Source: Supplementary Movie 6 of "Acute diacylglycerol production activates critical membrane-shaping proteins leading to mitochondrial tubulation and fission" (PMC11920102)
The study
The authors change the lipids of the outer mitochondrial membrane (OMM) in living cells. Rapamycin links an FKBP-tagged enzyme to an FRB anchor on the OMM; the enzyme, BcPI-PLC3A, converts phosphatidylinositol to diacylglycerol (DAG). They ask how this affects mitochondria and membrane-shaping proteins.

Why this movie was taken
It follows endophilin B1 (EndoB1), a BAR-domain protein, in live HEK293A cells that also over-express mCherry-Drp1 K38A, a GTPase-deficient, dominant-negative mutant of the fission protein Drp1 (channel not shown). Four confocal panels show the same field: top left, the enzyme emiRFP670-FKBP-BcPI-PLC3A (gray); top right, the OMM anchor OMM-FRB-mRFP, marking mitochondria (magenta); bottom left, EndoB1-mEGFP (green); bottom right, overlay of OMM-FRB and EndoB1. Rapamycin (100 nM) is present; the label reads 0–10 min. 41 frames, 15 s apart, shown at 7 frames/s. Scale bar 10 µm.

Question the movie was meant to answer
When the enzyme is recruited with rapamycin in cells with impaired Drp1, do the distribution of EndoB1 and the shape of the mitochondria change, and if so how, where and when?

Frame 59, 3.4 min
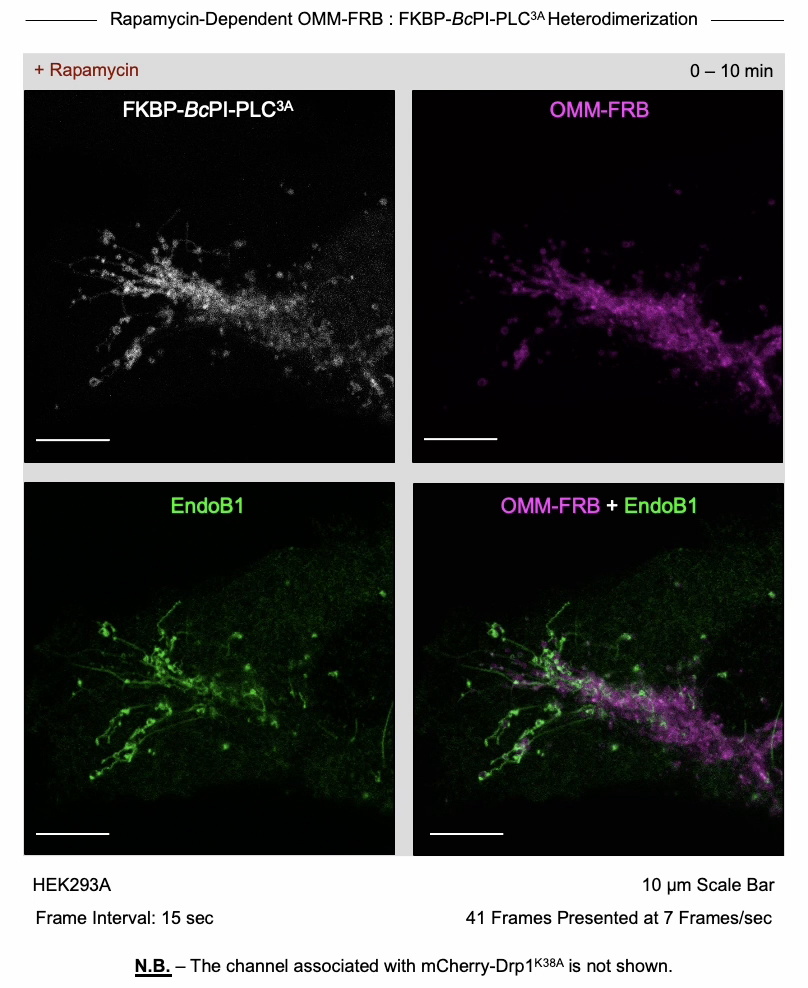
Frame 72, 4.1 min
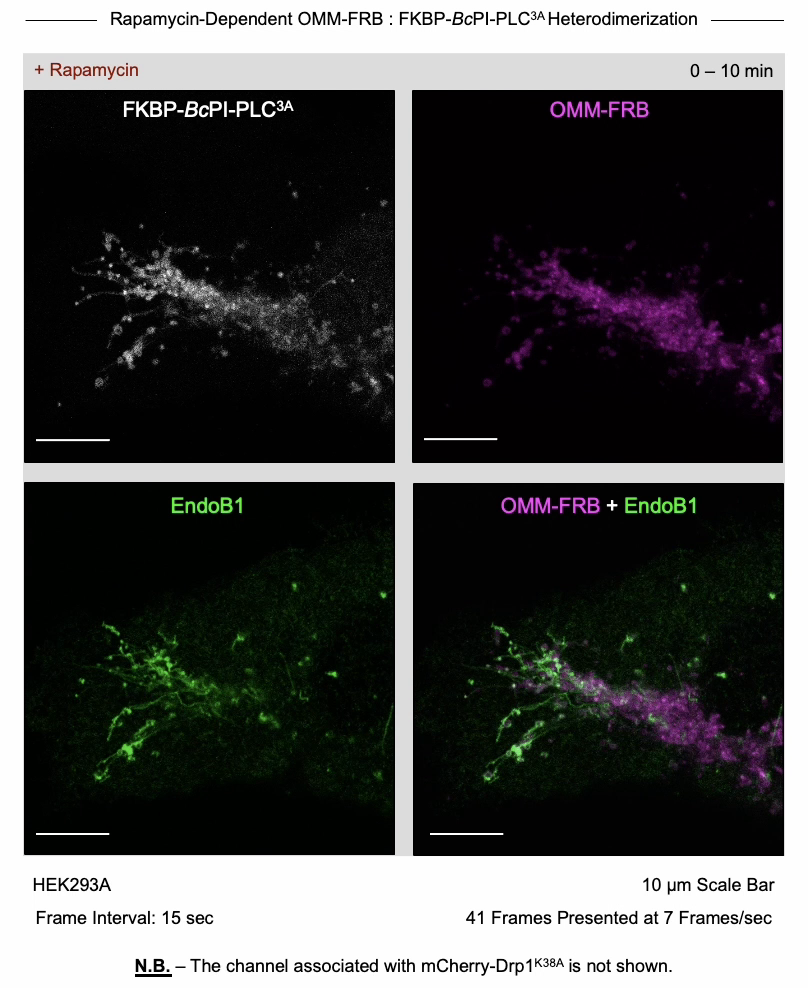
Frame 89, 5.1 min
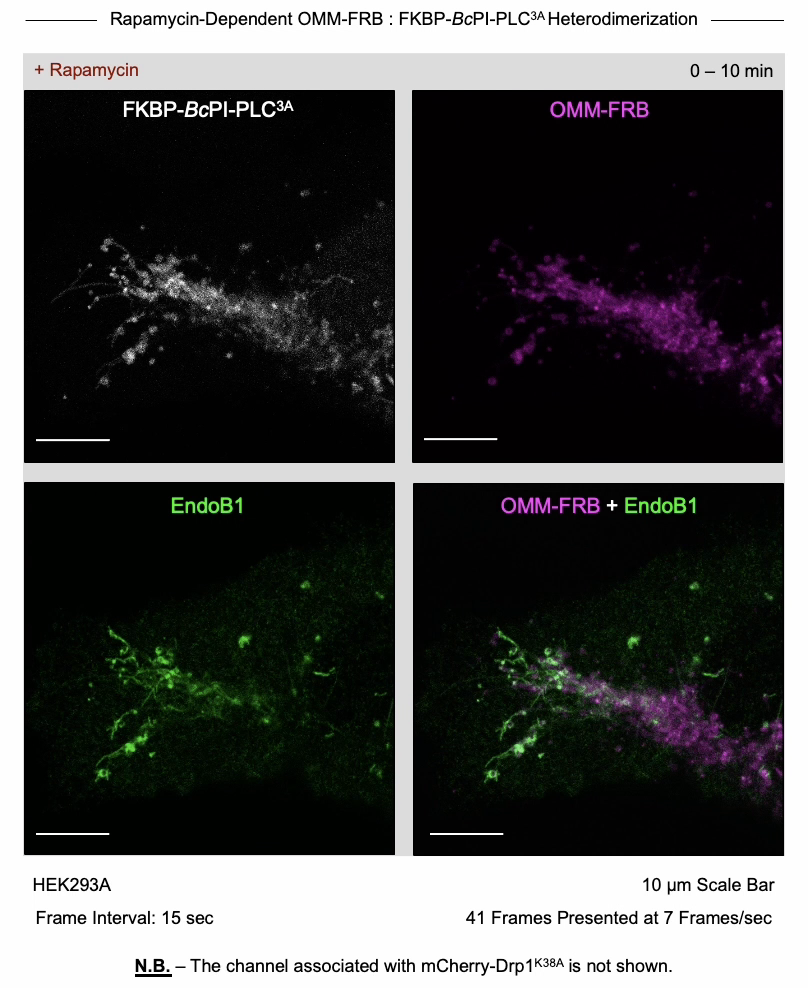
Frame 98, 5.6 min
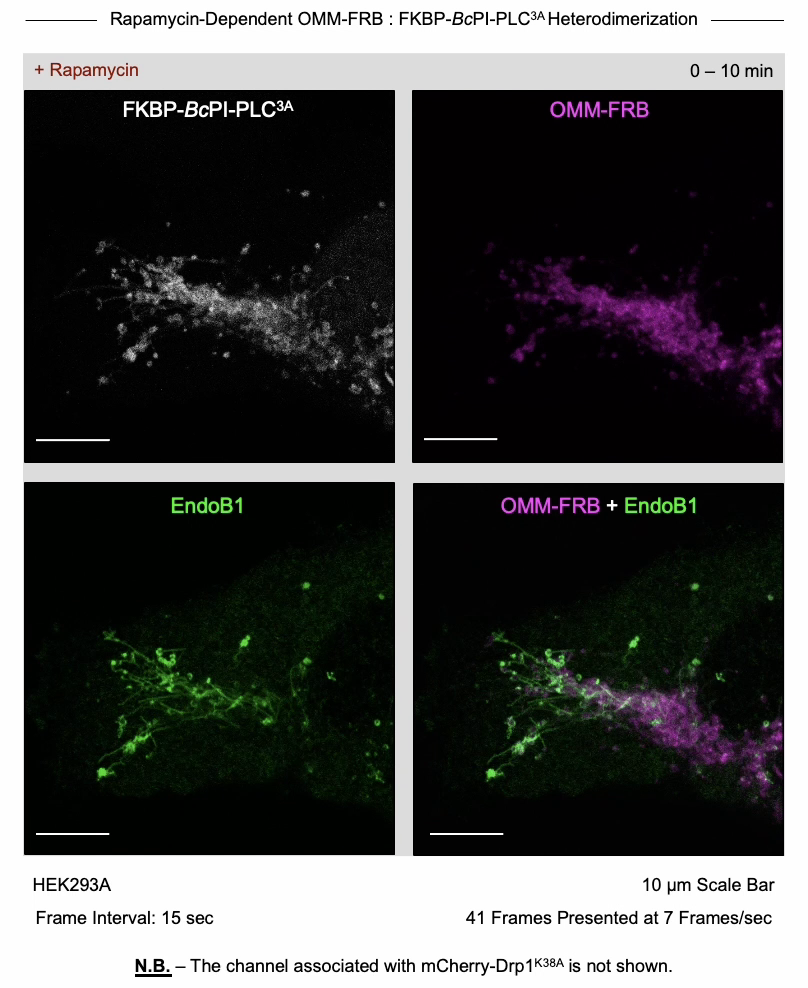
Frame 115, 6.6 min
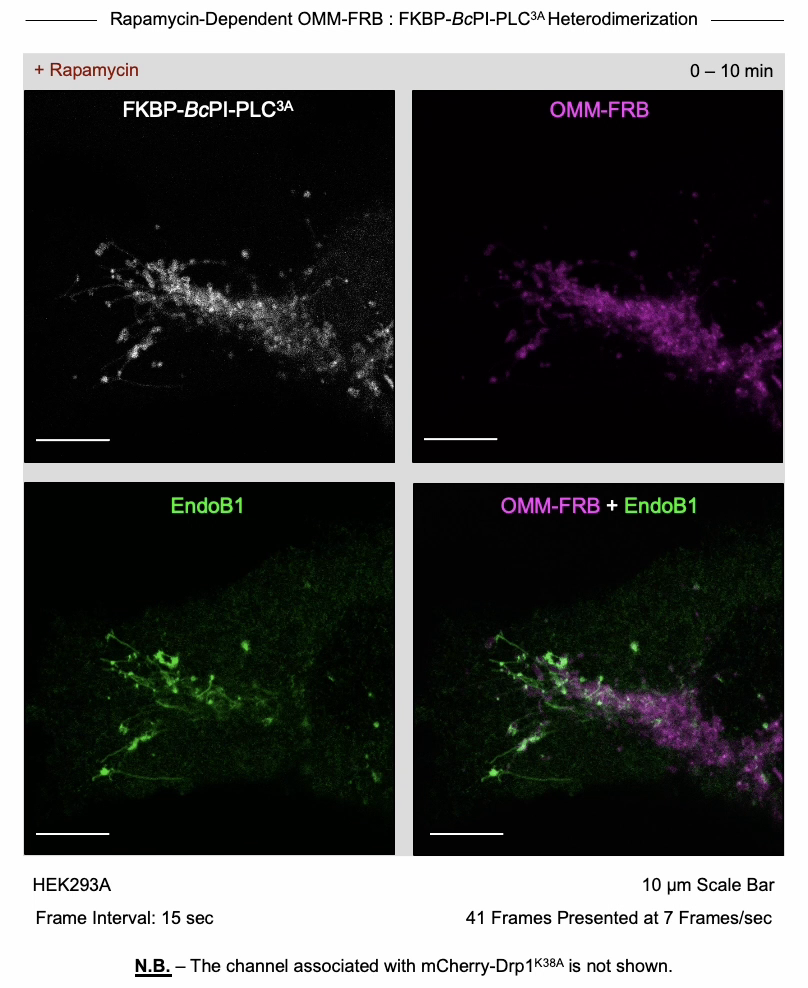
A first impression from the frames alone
Individual mitochondria carry EndoB1 in separate, self-limiting pulses that end at different times although enzyme stays docked. Seen: small isolated mitochondria gain EndoB1 at about 2.5–4 min. The far one above the bundle loses most of it by about 6.5 min. The nearer one brightens until about 5–6 min, then fades and is nearly bare by about 9.2–9.4 min. Enzyme stays clear on these bodies, and the upper fan keeps bright EndoB1 longer. The staggered endings argue against a single cell-wide off switch or a bleaching step. Inference: each mitochondrion may run its own timer, for example exhaustion of a finite PI stock or local DAG removal. Isolated bodies would then expire before connected membrane or membrane supplied at ER contacts. Only a few bodies are visible, and focus could affect any one of them.

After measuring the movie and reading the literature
Mitochondria shed a membrane-bending protein at different times
After an enzyme that makes the lipid diacylglycerol is docked on a cell's mitochondria, some separate mitochondria (12 of the 19 that could be scored in this one cell) gain the membrane-bending protein endophilin B1 and lose it again, minutes apart from one another, while the enzyme stays on them.

The cause is untested: no movie shows DAG and EndoB1 on the same mitochondria, none is in 3D, and my attempt to follow the DAG sensor in Movie 1 failed through misaligned crops. What follows separates what is seen from what is inferred.

Seen. In one cell, 19 isolated bodies had a scorable EndoB1 pulse (7 more did not). Fourteen pulses ended, and in 12 the enzyme and OMM marker stayed at 70% or more of their peak-time value. The 12 ends run from 3.0 to 8.75 min; five came by 4.25 min, four at 6.75 min or later. The first reader's far body falls from 5958 to 1662 units between 5.5 and 6.5 min and the nearer one is nearly bare by 9.5 min, both with enzyme in place. One hand-tracked body is empty at 3.25 min while two others are still filling. One near the nucleus loses every channel and is probably a focus exit.

Bleaching does not explain this: cytosolic EndoB1 falls as mitochondria fill and recovers as they empty. The pulses do not need the Drp1 mutant: in Movie 8, with normal Drp1, 9 of 13 scorable bodies end the same way at 2.75-8.25 min. Tethered EndoB1 without the enzyme ends in 1 of 24, a control weakened because bodies were found by the tethered signal itself. Against generality, EndoB1 mostly persists in the Drp1 KO cell of Movie 7, by eye.

Inferred. One simultaneous switch is rejected, but a shared decline over 6-10 min is present in both fans. Local lipid state is the likeliest cause, at about 55%: EndoB1 needs DAG on planar membrane, and the authors already suggest uneven PI supply or DAG clearance for their DAG-rich subset. A one-shot clock on a fixed PI stock is less likely, as one of seven hand-tracked bodies brightens twice. That isolated bodies expire before connected membrane is not established: the lower-right area keeps its signal, and size correlations are not significant. Tubules leaving the plane may explain some losses.

The paper reports transient tubulation and patchy DAG, not these staggered endings; its population EndoB1 signal stays up for 60 min, which goes against lasting release unless unsynchronised pulses and persistent tubules average out. What is new is the timing per mitochondrion. The decisive test is 3D imaging of a DAG probe, EndoB1 and OMM together, asking whether DAG falls before EndoB1 leaves.

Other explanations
1. Focus or movement. For: explains C, the 2 rejected endings and perhaps A after 7.5 min. Against: 12 of 14 endings here and 9 of 10 in Movie 8 keep E and M at or above 0.7. Under 10% as general cause; no z-stack to exclude it for any one body.

2. EndoB1-coated tubules leave or swing out of plane while the body stays. For: bright tubules sweep past bodies, and thin tubules carry little OMM marker. Against: several compact spots vanish with no tubule seen; cytosolic EndoB1 recovers. About 20%.

3. Competition for a limited EndoB1 pool. For: the earliest endings fall while cytosolic EndoB1 is dropping. Against: D, E, A and B end while it is flat or rising. About 10%.

4. Cell-wide off signal with differing sensitivity. For: the general decline over 6-10 min. Against: F is bare at 3.25 min while D and E are still filling; 5 of 12 endings by 4.25 min, 4 of 12 at 6.75 or later. About 15%; a single simultaneous switch is rejected.

5. Size or enzyme density sets the clock. Duration vs OMM content rho 0.44, p 0.16; end time vs OMM 0.50, p 0.10; end time vs enzyme/OMM -0.58, p 0.047 (n = 12, six tests, uncorrected). Movie 8, n = 9: same signs, none significant. Not established.

6. Bleaching or display scaling. Rejected (Movie 13).

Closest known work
PMC11920102 (source, the only paper opened): EndoB1 recruitment by OMM DAG, transient tubulation, a DAG-rich subset of mitochondria, and uneven PI supply or DAG clearance as the proposed reason. What is left as new: the timing per mitochondrion, that is, EndoB1 leaving at different times with enzyme still docked. The mechanism proposed by the first reader is largely the authors' own idea for DAG.
PMC4845016 (abstract only): EndoB1/EndoB2 foci move to damaged mitochondria; no DAG trigger or minute-scale release in the abstract.
PMC11799418 (abstract only): endophilin B1 on bilayers; no cell timing.
PMC3228761 (abstract only): individual mitochondria show ion transients independent of neighbours; ions, not BAR protein.
Five abstract searches found no asynchronous EndoB1 pulses; a limited search.

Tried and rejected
Movie 1 enzyme-following tracks: enzyme and sensor crops misaligned by 27 px, so its '32 of 50 bodies lose sensor' is not used. Sensor-only tracking can jump between neighbours, so its end/peak values are not used. Duration vs x position: none here (rho -0.02, p 0.96); in Movie 8 end time vs x rho -0.64, p 0.06. Body C dropped as focal exit, G as not clean. Movie 7 not measured (only 16 of 41 steps found). In Movie 13 bodies were detected on the tethered EndoB1 itself, so a body that lost it could drop out of tracking; this weakens that control.

